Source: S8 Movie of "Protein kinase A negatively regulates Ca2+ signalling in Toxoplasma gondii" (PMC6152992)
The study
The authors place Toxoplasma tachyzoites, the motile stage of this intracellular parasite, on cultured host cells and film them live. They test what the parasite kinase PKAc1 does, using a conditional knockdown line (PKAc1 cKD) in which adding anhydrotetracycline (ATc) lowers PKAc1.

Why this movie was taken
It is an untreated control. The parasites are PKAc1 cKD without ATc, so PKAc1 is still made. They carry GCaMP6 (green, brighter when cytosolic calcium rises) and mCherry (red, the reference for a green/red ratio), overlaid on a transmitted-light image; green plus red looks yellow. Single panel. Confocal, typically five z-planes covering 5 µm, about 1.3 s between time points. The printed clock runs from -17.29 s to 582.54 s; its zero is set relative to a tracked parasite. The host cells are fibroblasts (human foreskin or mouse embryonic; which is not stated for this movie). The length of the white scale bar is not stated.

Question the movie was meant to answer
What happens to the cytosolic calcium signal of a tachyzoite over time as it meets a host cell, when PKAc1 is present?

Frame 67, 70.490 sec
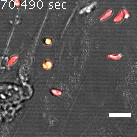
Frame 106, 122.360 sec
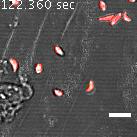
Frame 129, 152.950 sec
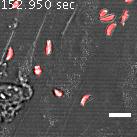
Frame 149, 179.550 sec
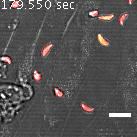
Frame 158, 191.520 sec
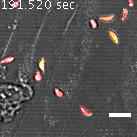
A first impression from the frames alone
The invader stays refractile for about four minutes, then becomes embedded abruptly with no calcium rise. Seen: the waist is gone by about 30 s, but the parasite keeps a bright centre and dark rim like the free cells until about 279 s. Between about 279 and 289 s it swings its long axis, loses the rim, dims in mCherry and lies among host granules, then keeps that look to the end. GCaMP6 shows no rise during the switch. Known: entry normally takes seconds to tens of seconds, and other work describes a parasite twist that helps pinch the vacuole off the host membrane. Inference: penetration and final sealing may be separated by minutes here, with the swing marking late closure or sinking. If so, the last step needs no visible calcium pulse. Simple rolling, or host cytoplasm closing over the cell, would look similar.

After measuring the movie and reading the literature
Parasite settles into host minutes after calcium falls
In one of one tracked cell, a Toxoplasma parasite lost its entry waist and high calcium signal within about 30 seconds, stayed shiny at the same spot for some four minutes, then swung about 77 degrees in 8 seconds and lost its shiny rim without a visible calcium pulse; whether it was already enclosed is untested, and the paper's own graph already marks late completion with flat calcium for this cell.

What the claim most needs, proof of when this parasite became enclosed, cannot be tested here: the file has no separate z-planes and no membrane label. My attempt to calibrate rim contrast against the labelled host membrane in S6 failed and rests on eye alone.

What is seen is one cell. The central tachyzoite arrives with high calcium, a waist travels along its body in about frames 20-28, and by about 30 s the waist and green signal are gone. It then keeps to the same site. Its rim contrast does not simply persist: it climbs to a maximum at 100-140 s while the outline shortens, then declines steadily. Tilting up and coming down again would explain this, although overlay clipping may exaggerate the shortening. Between 278 and 286 s the long axis swings about 77 degrees, length recovers and contrast falls from 30 to 18. Other cells in the field lie at 33-62. Host texture does not move or blur then. The reported mCherry dimming is mostly loss of white transmitted light.

No calcium pulse accompanies the swing. Green shifts up slightly, about as much as its scatter, and the overlay hides low ratios, but the authors' trace for this cell shows only a slow rise.

Two invaders measured elsewhere do not repeat it. The S7 parasite loses its rim by 28-39 s; S10 is already low at 29 s and declines further to about 21 by 96 s. In S6 a host-membrane ring is visible by 22.8 s while the body stays bright for tens of seconds more, so a shiny parasite can already be wrapped. Against that, the delay here is several times longer, and contrast in an embedded parasite itself varies. I favour early entry with slow flattening (about 50 %) over late completion or closure (about 30 %) and a silent second entry (about 15 %).

The paper already plots much of this. Fig 5B marks completion for this cell at 203-220 s against a calcium baseline at 23.94 s. Completion later than 100 s appears in 2 of 12 untreated and 2 of 20 parental traces, by eye. The passages read do not discuss them, and the swing follows the authors' mark by about a minute. Elsewhere, motor mutants stall for up to 8 min, and a twist is cited as ending invasion (original not opened). What remains new is a late, calcium-silent swing in one motor-competent parasite, of unknown cause.

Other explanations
A. Late completion of entry or late vacuole closure, swing as a closing twist: about 30 %. For: contrast is in the free-cell range until about 275 s; the authors mark completion at 203.49 s (Fig 5Bi) and about 220 s (5Bii); a closing twist is cited as established. Against: the swing comes about 60-80 s after the authors' mark; in-plane turning is not axial twisting; no membrane or junction label.

B. Failed first attempt, return to the surface at 60-140 s and silent re-entry at about 280 s: about 15 %. For: contrast rises and the red area falls after 60 s. Against: the parasite stays at the site; no second waist in frames 216-231; no second calcium peak.

C. Focus, drift or display artefact: about 5 %. For: overlay clipping distorts the red area. Against: host texture and position are steady and a nearby free parasite keeps its look across the switch.

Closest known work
Nearest opened paper: PMC6152992 (source; passages and figures opened). Same cell, late completion mark and flat calcium. Left as new: only the tilt-like phase, the 77-degree swing and rim loss at 278-286 s, in one cell.

PMC6893294 (opened, passages): actomyosin mutants stall at the junction for up to 8 min. Same: minutes-long entry. Differs: mutants, constriction still present; here the waist had gone.

PMC9181098 (opened, passages): cites a tachyzoite twist as ending invasion (Pavlou et al. 2018, Cell Host Microbe; not found by search, not opened, so its timing and geometry were not checked). Differs: no calcium.

PMC5101828 (opened, passages): MyoA-deficient parasites rotated by host membrane folds; cites Suss-Toby 1996 for pinching off by a fission pore. Differs: mutants, no calcium in the passages read.

PMC12549874 (opened, passages): early host membrane perforation; no match on late closure in the passages read.

PMC3681593 and PMC4316648: seen in search only.

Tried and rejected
Focus or drift jump: rejected, host texture steady. Repeated frames: none. mCherry dimming as a sign of depth: not supported by the fixed disk, although the in-mask mean falls about 10 %. Dark rim as proof of being outside: not reliable alone; S6 shows a bright body with a membrane ring, and the embedded S7 parasite varies between about 12 and 28. Shape as the whole explanation of contrast: not supported, r = -0.21 in other cells. S6 ring-versus-contrast quantification failed by a script error and was not repeated. Z-planes are not in the file.

